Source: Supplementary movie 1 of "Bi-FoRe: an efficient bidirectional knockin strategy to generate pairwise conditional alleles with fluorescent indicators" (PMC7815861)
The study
The authors use CRISPR/Cas9 to insert a Cre-invertible donor (FoRe) into an intron of a zebrafish gene, so that each allele carries a fluorescent label for its state. At sox10, expressed mainly in otic vesicle and neural crest cells, the uninverted allele is designed to keep the gene functional and express tdTomato (red); Cre inversion is designed to disrupt the gene and switch the label to EGFP (green).

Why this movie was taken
It is the mosaic cell-tracing test. A live embryo from an incross of fish homozygous for the sox10 FoRe allele received 10 pg Cre mRNA at the vegetal pole at the one-cell stage, to give a mixture of red and green cells. It is a single-panel reconstruction from lightsheet imaging (10x objective), from 24 to 36.5 hpf (hours post-fertilization; clock printed in frames). The frame interval is not stated; no scale bar is visible in the supplied frames.

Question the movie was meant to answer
How do sox10-expressing neural crest cells with the red or green label behave over time within the same embryo, and do the two populations differ?

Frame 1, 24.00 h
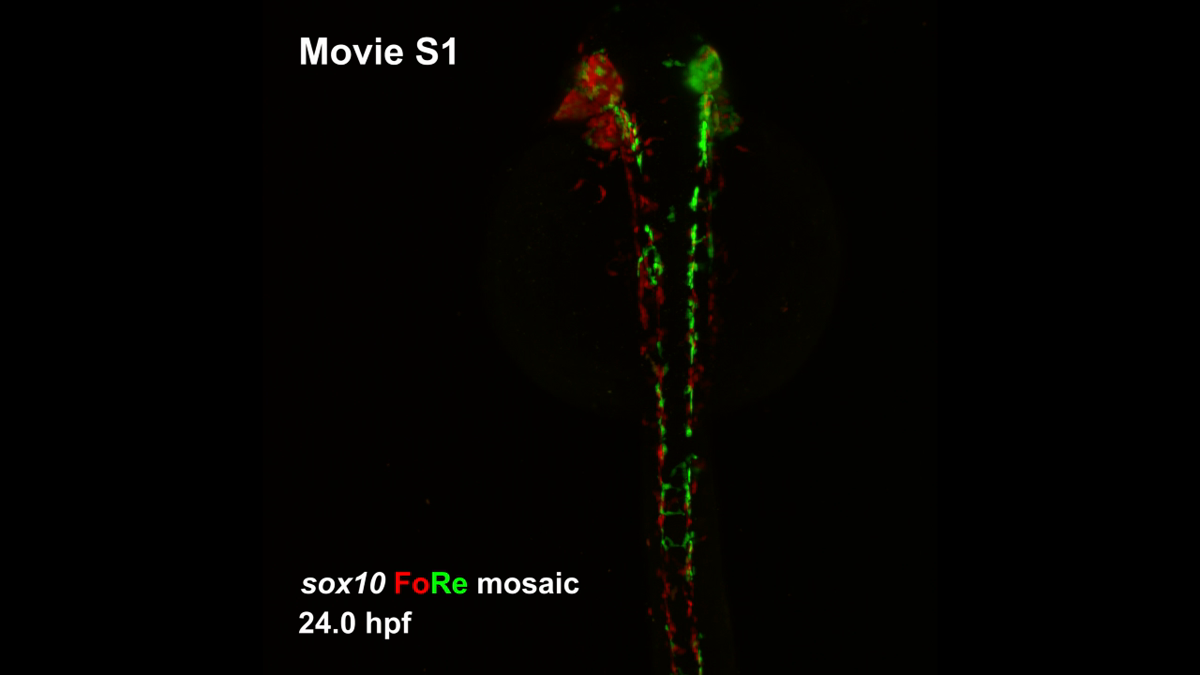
Neural crest cells leave the dorsal neural tube and migrate out to form pigment cells, peripheral glia and neurons. Sox10 is a transcription factor that the non-skeletal crest lineages need for specification, survival and dispersal; in known zebrafish sox10 mutants, many trunk crest cells stay near the neural tube and later die. The otic epithelium also expresses it. Here tdTomato marks cells with an intact, uninverted allele, and EGFP marks cells in which Cre has inverted an allele, designed to abolish Sox10. Because the embryo is homozygous, a cell carrying both labels may have one working copy, although overlapping cells would look the same in a projection. The mosaic therefore tests whether losing Sox10 changes a cell's behaviour beside normal neighbours.

At 24 hpf, crest cells line both sides of the trunk in two long, interrupted strands. Both labels occur there, so EGFP cells were evidently able to switch on the sox10 locus. The two rounded anterior masses are probably the otic vesicles, one mostly tdTomato with EGFP patches, the other mostly EGFP, as expected if Cre acted unevenly among early lineages. The flatter sheets beside and behind them are more likely crest in the posterior branchial arches, which sox10 reporters also label at this age [PMC2601039]. Already, most scattered cells lateral to the strands carry tdTomato, while EGFP cells mainly hug the strands, some bridging the midline. This hints at impaired dispersal, but one time point cannot show movement, and a view from above hides cells descending between neural tube and somites.

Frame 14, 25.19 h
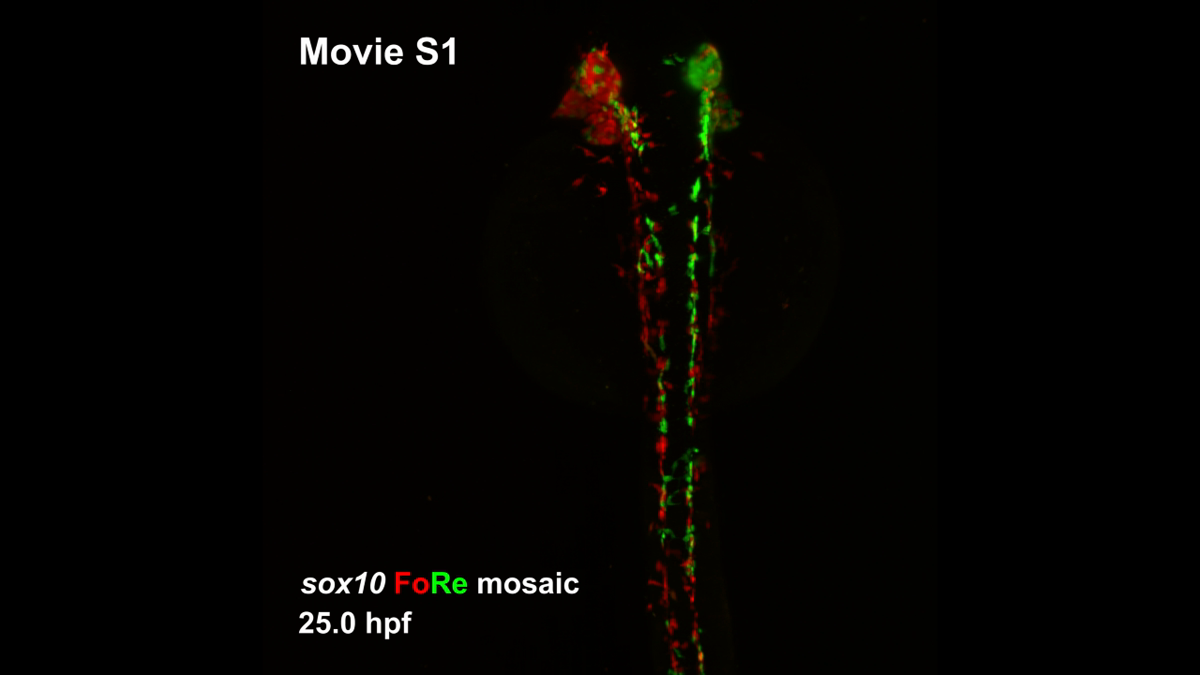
The tdTomato crest cells, with intact sox10, become easier to see and constantly change shape, but only a few gain distance. Behind the mostly tdTomato otic region, spindle-shaped and branched cells brighten and redraw their outlines while keeping their places. The clear traveller is a lone cell on the opposite flank, which moves outward and tailward from the strand. Its elongated, changing shape fits active protrusion-driven migration, probably of a pigment precursor on the lateral pathway. Because tdTomato is still accumulating, a newly visible cell is not necessarily a newly arrived one.

Most EGFP cells keep their places, including the loop of cells beside the anterior trunk and the interrupted strand opposite. They are not inert, though: the bridges across the midline thin and partly break up, and one EGFP profile on the outer strand of the EGFP-rich side advances tailward by about half a segment, perhaps a glial precursor following the lateral line nerve. Sox10 disruption may therefore limit sideways dispersal without stopping shape change, or every kind of travel. Remaining tdTomato cells in the strands, and possible one-copy cells, mean label alone does not predict behaviour.

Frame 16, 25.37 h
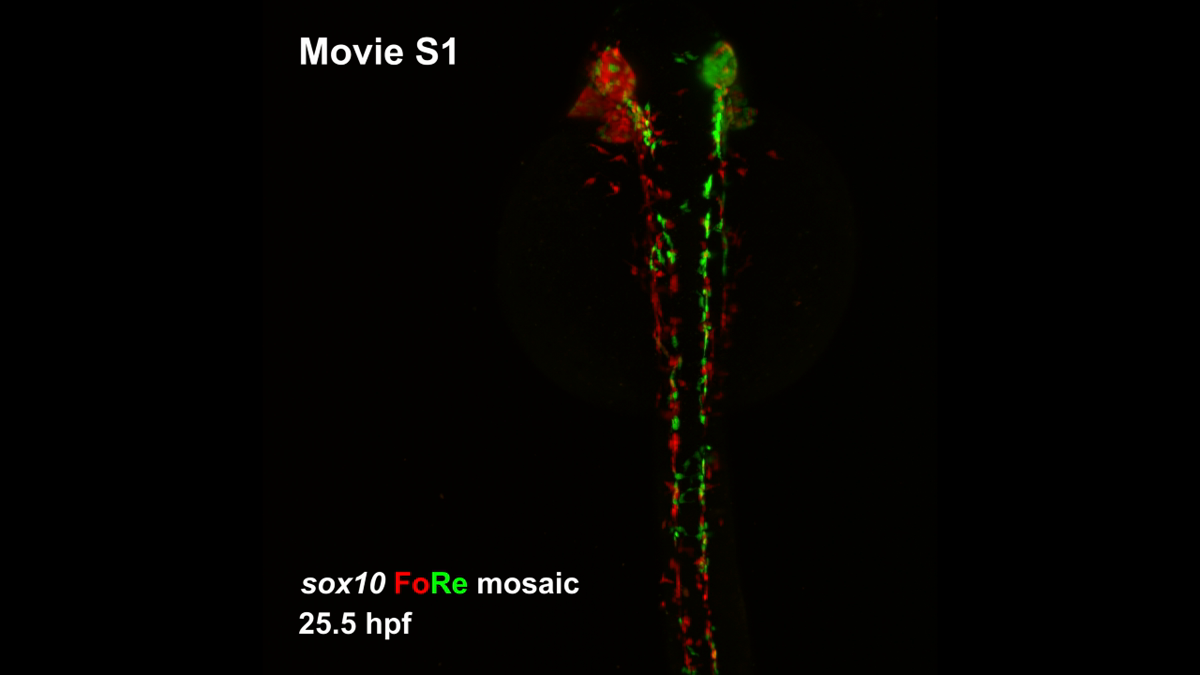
The crest cells mainly remodel their shapes over these roughly eleven minutes (the printed clock only steps in half hours), with little net dispersal. Nearly everything labelled shifts together, so that common displacement is movement of the whole embryo rather than migration. Measured against the otic region, the tdTomato cells just behind it stay almost in place, but the foremost becomes longer and thinner and its neighbour flattens. This is probably protrusion and retraction as the cells probe their surroundings before committing to a direction.

EGFP cells also remodel: one beside the tdTomato-rich otic region changes from a thin, looped outline to a compact spindle pointing forward, and the isolated midline pair changes shape. Cells presumed to lack Sox10 therefore keep a dynamic cytoskeleton, although a remaining working copy could also explain this. The long EGFP profile on the outer strand does not visibly lengthen further, but so short an interval says little about whether it is nerve-following glia. Neither population clearly outpaces the other.

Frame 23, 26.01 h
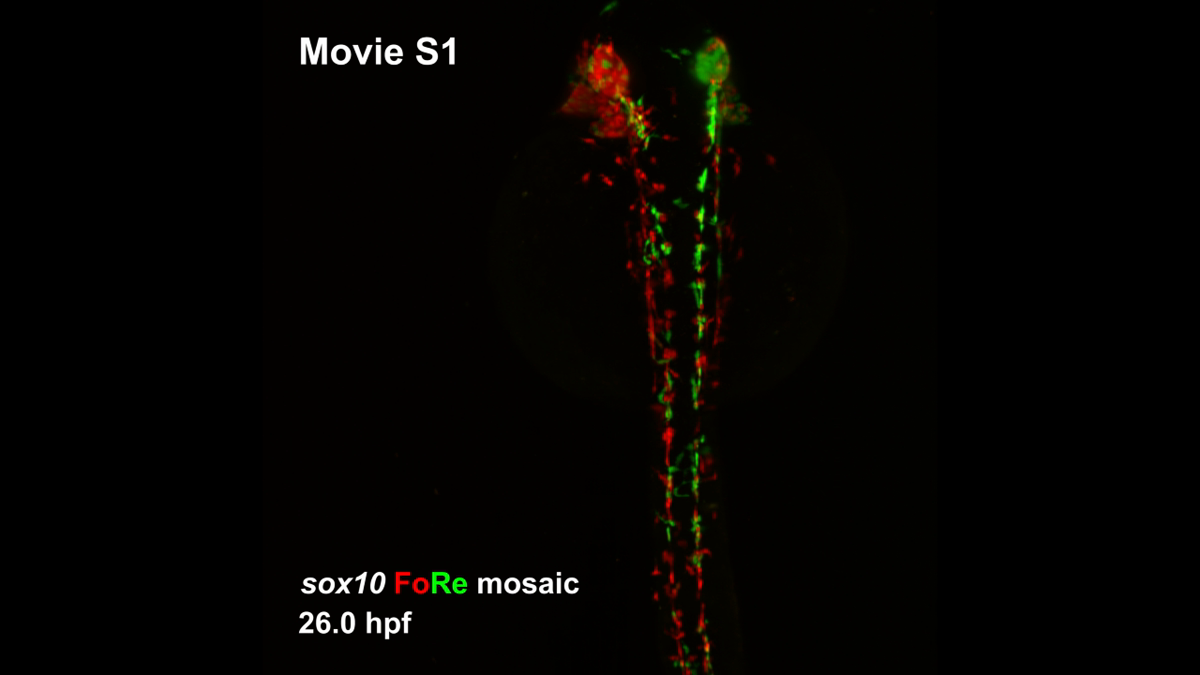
The crest cells resume short, individual movements between 25.5 and 26.0 hpf, but do not spread outward as a group. Measured against the tdTomato-rich otic region, the two nearest tdTomato cells behind it part ways: one moves closer to the otic tissue, while its neighbour rounds up and returns toward the strand. Such changes in direction fit exploratory migration, perhaps with repulsion on contact between crest cells, although no clear contact is visible here.

At the anterior cluster, one tdTomato cell separates and moves toward the midline as a spindle. An adjacent EGFP cell sends a thin process the same way, but its body stays behind. On the opposite side, another EGFP profile opens into a thin loop beside the strand. Protrusion thus continues in these EGFP cells with little displacement, a contrast consistent with Sox10 aiding dispersal. However, the long outer EGFP profile now has its bulk slightly farther tailward, modestly reviving the nerve-following interpretation.

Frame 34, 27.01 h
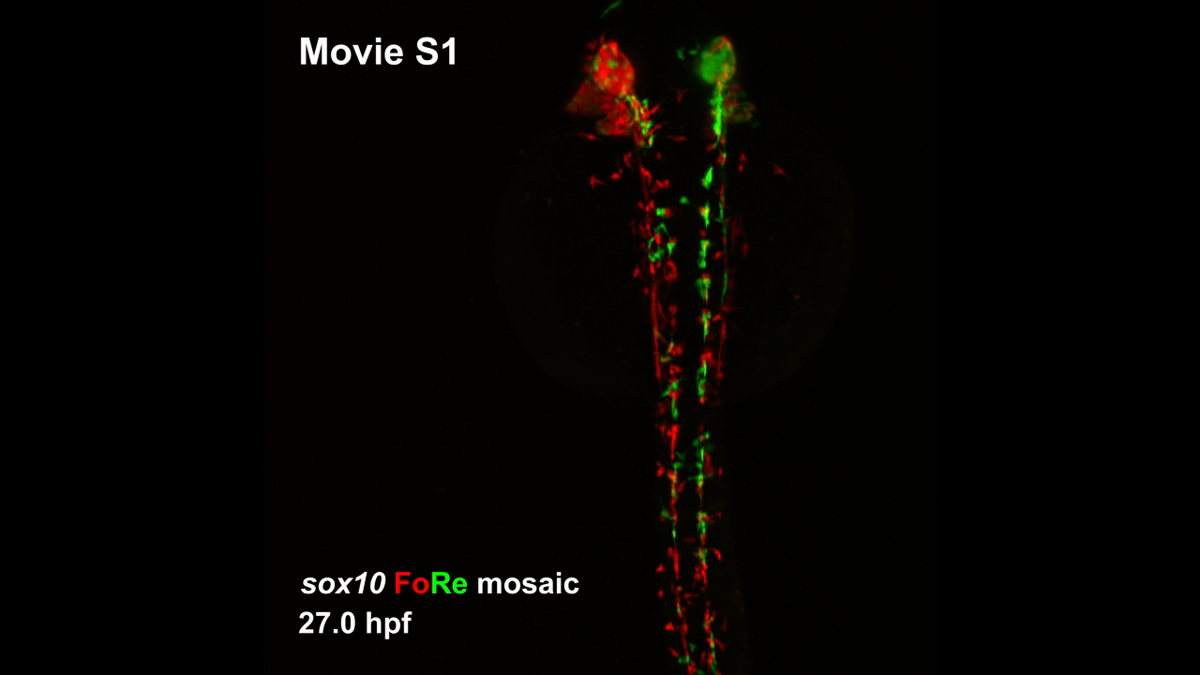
The two sox10 populations differ more in individual shape than in collective spread this hour. Several tdTomato cells beside the anterior cluster extend longer processes toward the midline, and the one between the otic regions becomes forked. Behind the tdTomato-rich otic region, cells stretch or branch with little net movement, probably still testing their substrate. On the opposite flank, the lone tdTomato cell moves tailward and slightly farther out, the clearest sideways dispersal.

The EGFP process beside the anterior cluster has retracted, and the isolated midline EGFP cell loses its tail and becomes compact. Retraction, rounding or a change in viewing angle could explain this; nothing shows death.

The long outer EGFP profile advances tailward again, while tdTomato strands on both flanks also reach farther back. This strengthens the case for glia following growing lateral line nerves, which in sox10 mutants are severely reduced and stay near the nerve's base [PMC5333849]. Yet this EGFP cell carries no tdTomato above background, as a cell with an intact copy should. Leftover Sox10, help from normal neighbours, or tdTomato too faint to display could explain its progress.

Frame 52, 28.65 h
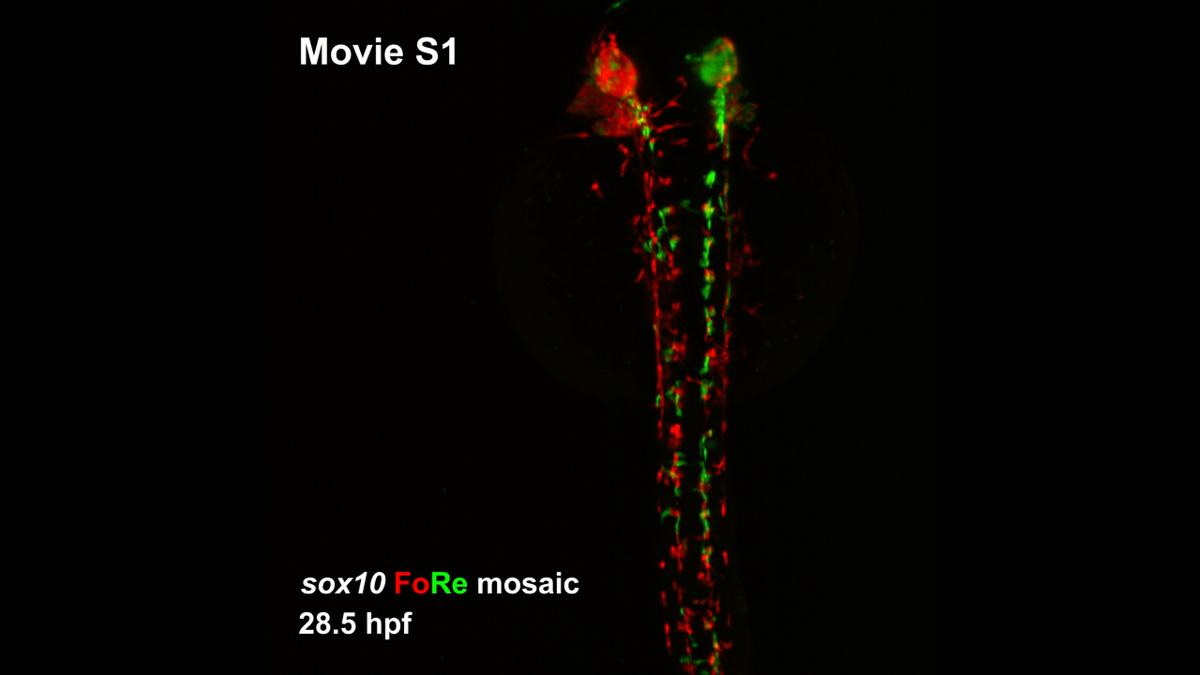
A glial-like EGFP cell divides while migrating. On the outer tract of the EGFP-rich side, the leading part of the long profile rounds up at about 27.9 h, splits into two round bodies by 28.1 h, and re-elongates along the tract. EGFP at the front then continues tailward. A cell with no detectable tdTomato can therefore both proliferate and travel here, probably along the lateral line nerve. On the other flank, an EGFP cell sends a process out from the medial strand and shifts its body onto the tdTomato tract, and another reaches toward it farther back.

tdTomato cells also advance: both outer tracts extend tailward, long processes reach toward the midline, and branched cells appear farther out beside the anterior trunk. The lone cell opposite, however, rounds up and drifts back toward the trunk. Within the medial strands, tdTomato cells now gather into regularly spaced clusters, matching the segmental streams known for trunk crest [PMC3548841].

The midline EGFP cell regrows a process. Two EGFP cells medial to the EGFP-rich otic vesicle close up against it. EGFP cells are thus scarce over the yolk rather than stationary.

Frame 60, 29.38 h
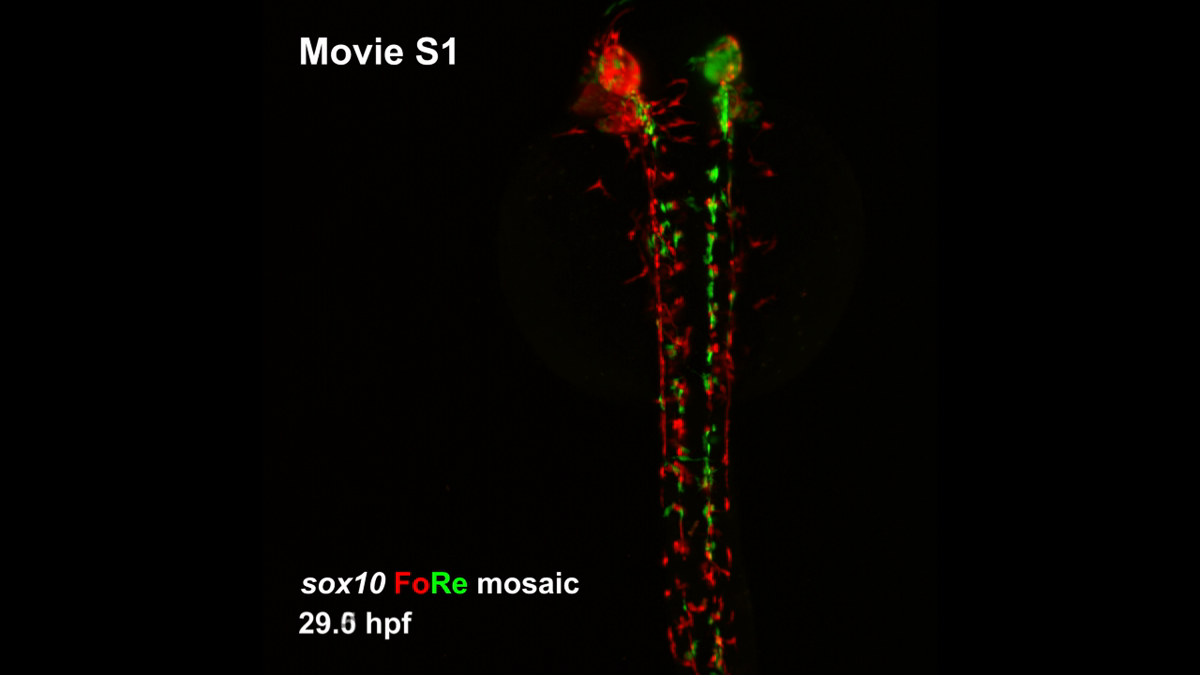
The tdTomato crest cells keep dispersing by several routes. In front of the tdTomato-rich otic vesicle, one draws out into a long arc that curves around the head toward the midline, probably cranial crest following the surface of the brain. Beside the anterior trunk on the EGFP-rich flank, branched tdTomato cells move farther from the strand, and on the opposite flank another extends away beside the EGFP group. The outlying cell behind the tdTomato-rich otic region turns from compact to three-armed with little net travel, probably before choosing a new leading edge; it is now the lone cell of its flank. The former lone cell on the EGFP-rich flank stays round and drifts nearer the trunk, as a neighbour's process comes close.

Farther back, an EGFP process still spans the strands, a remnant of the earlier bridges. On the outer tract, the leading EGFP moves tailward again, while a second EGFP body rounds up behind it against a tdTomato cell; another division is possible, but no split is resolved. Most EGFP cells in the medial strands only remodel, so the contrast holds for sideways dispersal but not along the nerve.

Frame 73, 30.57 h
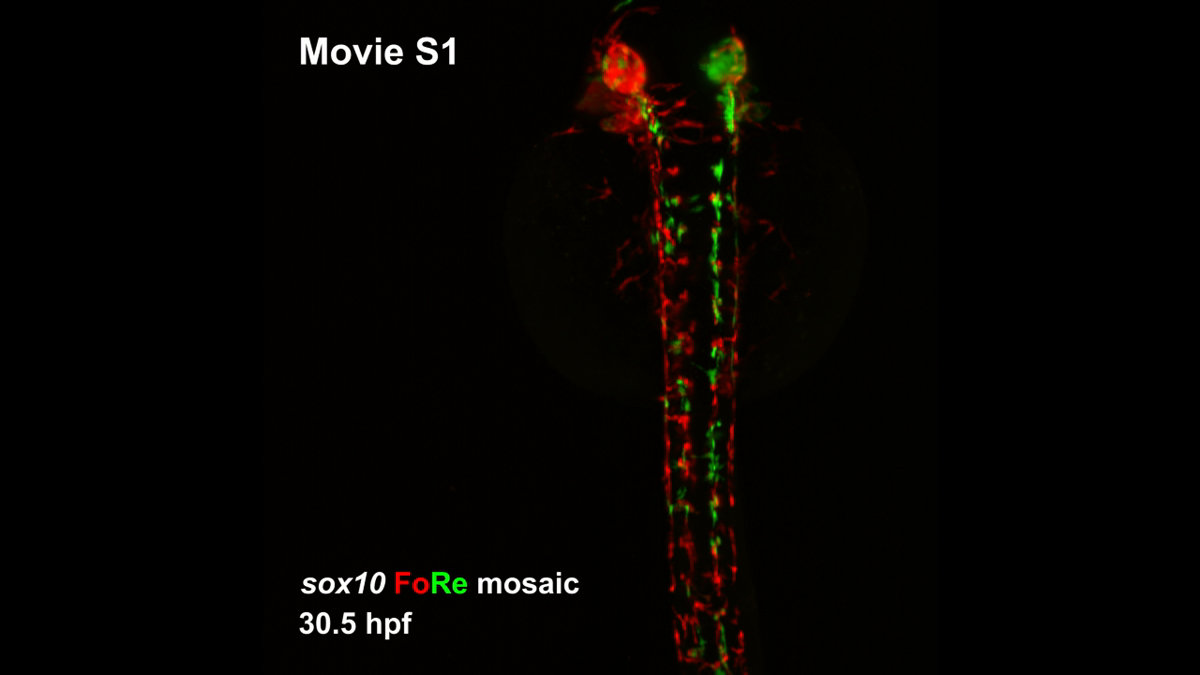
The tdTomato crest cells now reach new ground on several sides. In front of the tdTomato-rich otic vesicle, the arc lengthens around the head, its tip well toward the midline. Beside the EGFP group, the stretched tdTomato process gives way to a loose chain of slender cells well outside the strand, fitting pigment precursors entering the lateral pathway. Opposite, branched cells draw out into long spindles farther from the strand. The lone cell behind the tdTomato-rich otic region contracts, then re-extends its arms with little net travel, as in its earlier pause. Near that region, the arched midline cell straightens, while cells behind it send fine processes across much of the gap; two appear linked, though contact and overlap look alike here.

Most EGFP cells stay in the medial strands, and the process spanning them farther back thins to a thread. On the outer tract, however, the leading EGFP keeps moving tailward between and past tdTomato cells, and EGFP from the rounded body stretches out again behind it. The EGFP cells that approached the EGFP-rich otic vesicle now merge with its outline. The contrast is therefore one of route: few EGFP cells go sideways, yet some travel well along the presumed nerve.

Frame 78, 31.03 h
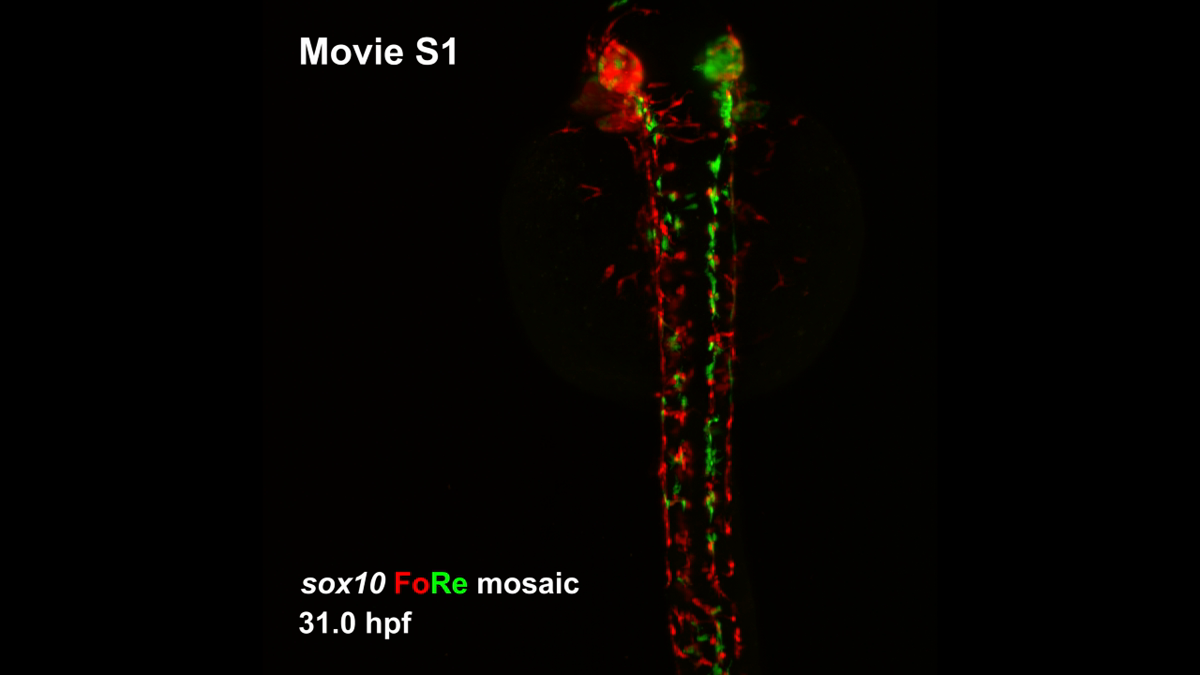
The tdTomato crest cells spend this half hour mostly changing shape and direction. The tissue jumps abruptly just after the previous note, so some time was probably lost and the pace cannot be read exactly. The lone cell behind the tdTomato-rich otic region draws in and becomes V-shaped, both arms pointing away from the trunk and its body slightly farther out; two competing protrusions probably precede the choice of one leading edge. The slender cells beside the EGFP group shorten and thicken, while opposite one spindle becomes three-armed. At the front of the head, the arc thins in its middle as a cell body gathers near its leading end, as in a forward translocation. The apparently linked midline pair has separated, so any contact was brief.

EGFP cells in the medial strands remain there but stay active: the block behind the EGFP-rich otic region loosens, and the midline pair lengthens. On the adjacent outer tract, two separate EGFP profiles now follow one another tailward, as migrating glia would. They show little or no tdTomato, so leftover Sox10 or support from neighbours remain possible explanations.

